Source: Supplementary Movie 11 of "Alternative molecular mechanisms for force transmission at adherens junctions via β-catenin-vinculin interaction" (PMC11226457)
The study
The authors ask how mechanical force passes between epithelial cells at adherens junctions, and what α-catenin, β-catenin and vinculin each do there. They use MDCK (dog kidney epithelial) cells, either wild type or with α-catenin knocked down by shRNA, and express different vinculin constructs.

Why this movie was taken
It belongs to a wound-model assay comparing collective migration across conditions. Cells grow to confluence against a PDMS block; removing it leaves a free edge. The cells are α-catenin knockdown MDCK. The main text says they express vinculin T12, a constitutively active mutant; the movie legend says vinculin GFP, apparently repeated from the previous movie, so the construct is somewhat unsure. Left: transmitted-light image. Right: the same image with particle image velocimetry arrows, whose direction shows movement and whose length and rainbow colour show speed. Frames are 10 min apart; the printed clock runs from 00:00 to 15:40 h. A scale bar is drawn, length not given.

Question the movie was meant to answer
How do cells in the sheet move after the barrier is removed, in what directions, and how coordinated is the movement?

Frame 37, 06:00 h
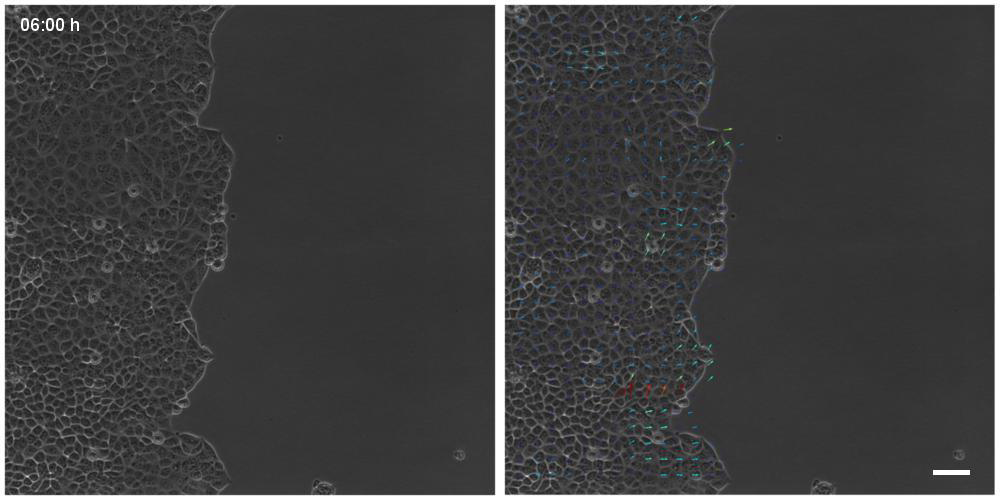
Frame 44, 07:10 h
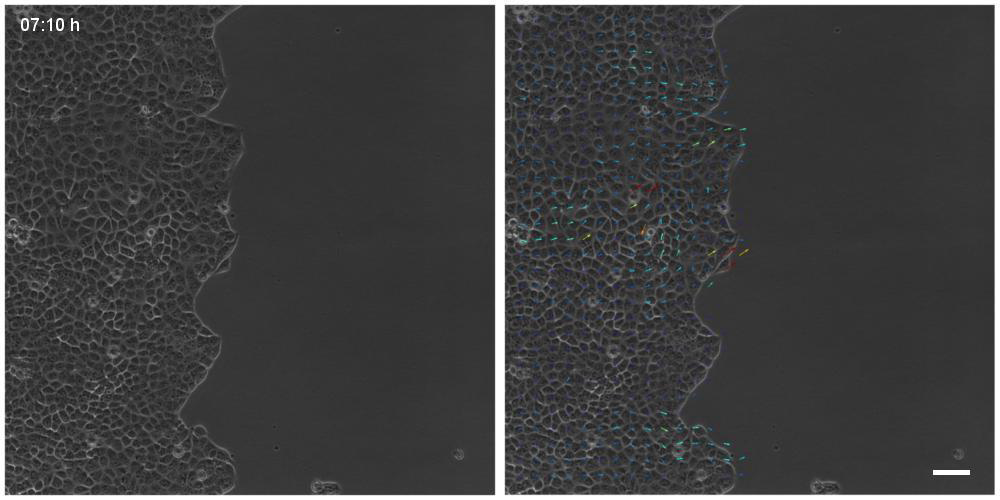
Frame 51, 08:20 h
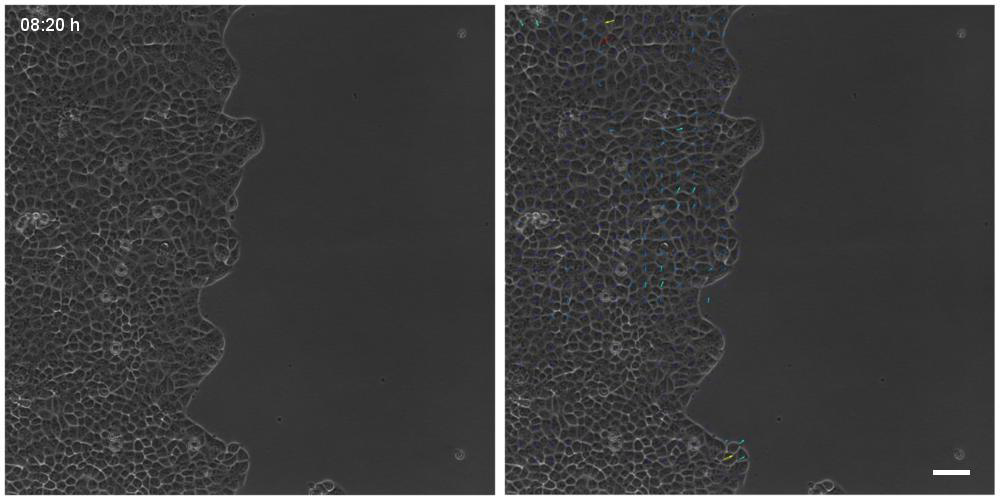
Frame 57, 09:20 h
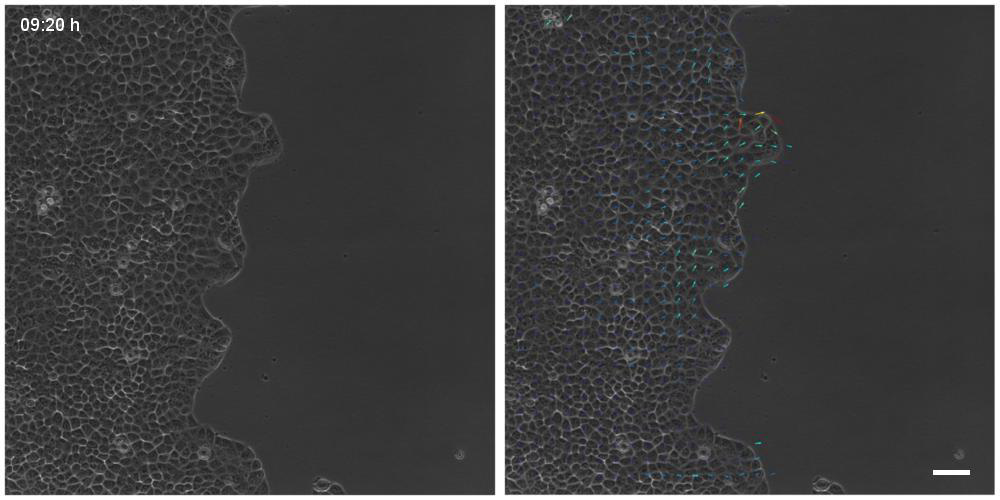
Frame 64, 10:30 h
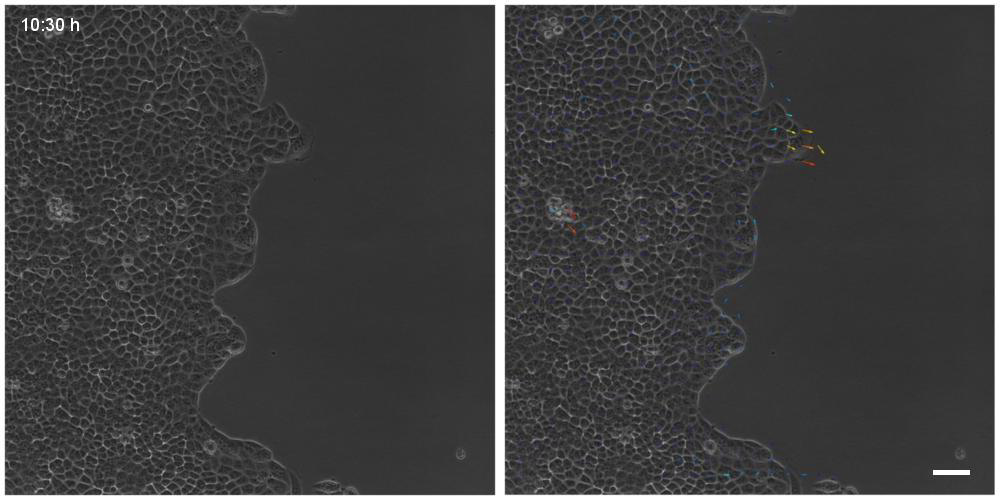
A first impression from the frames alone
Followers converge along the border for about two hours before the finger has a clear leader. Frames: from about 06:20 a column several cells wide moves parallel to the margin, from behind the middle bulge into the upper bulge, and turns outward from about 08:00. The flat candidate leader is only recognisable at the tip from about 08:50. Established: in other MDCK sheets, follower traction and stress rise before a leader emerges. Inference: the finger may be specified by recruitment from behind and from the side, even with reduced α-catenin. Transport along the edge is a less expected route than straight outward pulling. Deflection by crowding is the main alternative.

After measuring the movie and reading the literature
Cells slide along wound edge behind existing leader
In one wound movie a broad band of cells behind the edge slid sideways for about three hours towards a growing bulge, but the flat cell at the bulge's tip was already in place and most sliding cells stayed behind the finger rather than entering it.

The first reader saw cells a few rows behind a wound edge moving along it before a migrating finger appeared, and suggested that the finger was specified by recruitment before it had a leader. That order fails here, and cause cannot be tested without force measurements and many fingers. Everything below concerns one stream and one finger.

The stream is real. The field does not drift, the velocity measurement recovers a known shift, and a kymograph shows rows of cells sliding up the sheet from about 06:00 to 09:50. At its height the tissue moved about 2 px per frame along the border and hardly outward. It passed behind the middle bulge towards the upper one, then turned outward.

Two parts of the story fail. The flat, granular edge cell at the tip can be followed back from 09:00 to about 05:00; it is recognisable by 05:40-06:00 and fringed by 06:30, and its bulge already stood 16-21 px ahead. The stream starts at or after that. And most stream cells do not become the finger: core-stream seeds supply 0 of 230 finger points at 12:00, and on a generous definition 21 of 132, then 40 of 184 at 15:40, below their 30% share of all points followed.

One part survives, narrowly. For about two hours sideways inflow was the main supply to the broad zone beneath the upper bulge, although the bulge itself was fed mainly from behind. This inflow is at the 98th-99th percentile for the movie, while the middle bulge lost tissue sideways. As a rule it is weak: windows fed mainly from the side were followed by top-third advance in 20 of 44 cases here, 21 of 61 in wild type, which is chance, and 37 of 60 in knockdown cells. Part of any such link is mere conservation of area.

Streams along the edge are common. All three MDCK movies spend about 13% of space and time above the same threshold, and this region flowed the other way one to two hours earlier. At onset the flow ran from a denser to a sparser zone, though those counts were not hand-checked. A fluctuating collective flow, perhaps biased by crowding, is the simplest account; pulling by the existing leader is not excluded.

The paper pools directions in rose plots, and nothing returned from its text, figures or supplements describes leaders or edge-parallel streams. The nearest work I opened reports follower stresses before leaders; another reports early velocity fields with equal parallel and normal components. What is left is an ordinary flow with one modest twist: sideways supply of one finger's base.

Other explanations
1. The existing leader or bulge draws cells sideways (about 20%). For: both precede or coincide with the stream; convergence near the bulge; later outward turn. Against: the stream lies deep (median 63 px) and reverses an earlier flow; cells behind the leader were hardly moving outward (vx 0.25-0.4 at 06:30-07:20). Needs traction.
2. Followers specify the finger before any leader, the first reader's idea (about 8%). For: convergence in one 2 h window goes with edge advance in the next (main r 0.36 and 0.52; partial 0.26 and 0.46; other movies partial 0.15-0.30); net sideways inflow goes with next-2 h advance more than inflow from behind in all 3 movies (r 0.35, 0.28, 0.20 against 0.18, 0.10, -0.16). Against: spread leader by 05:40-06:00; bulge already 16-21 px ahead; 0 of 230 core-stream points in the finger; windows fed mainly from the side are followed by top-third advance in 20 of 44 (main), 21 of 61 (wild type, chance level) and 37 of 60 (KD) overlapping windows. The three-hour lead correlation in main (0.39) is absent in the other movies (0.10, 0.06).
3. Drift, PIV or focus artefact (about 1%). Against: registration, synthetic shift, kymograph.

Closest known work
Nearest: PMC6110746 (opened, passages read). MDCK; cells 2-6 layers behind show raised traction and stress before leaders appear, and pull on them. Same: activity a few rows back near an outgrowth. Differs: forces, before migration; here velocity only, one finger, and a spread edge cell already present.
PMC3591275 (opened, passages read). MDCK stencil release; complex correlated velocity fields, with parallel and normal components equally distributed at early times and asymmetric once leaders and fingers form. Makes edge-parallel motion expected. Differs: statistics, not the fate of one stream.
PMC7075903 (abstract opening only): swirl-like correlations over ten or more cell sizes from uncoordinated motility.
PMC6235569 (abstract opening only): imposed shear gives damped collective oscillation; loosely resembles the reversal.
Petitjean 2010 was not found in the open search.
Left as new: only the flux account of one finger's base, fed mainly from the side while a leader was already present.

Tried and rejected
Drift and PIV error. Backtracking by coarse PIV was repeated with finer flow; forward-backward error 0.1 px tests self-consistency only. A fixed box for the stream gave 0% entry, so a tracked definition was added and gave 16-22%. 11.9% of raw coarse vector components in the finger region at frames 61-75 are near the search limit, so late finger tracks are less certain than stream tracks. The convergence-advance lag peaks at 0 h in the two other movies. Flux box size matters: the base is fed mainly from the side, the bulge itself mainly from behind, and in the uniform 2 h boxes from frame 43 sideways and rear supply are about equal (968 against 974 at y 150). Windows in a check overlap, so no p value is claimed. A check timed out and was redone in checks.

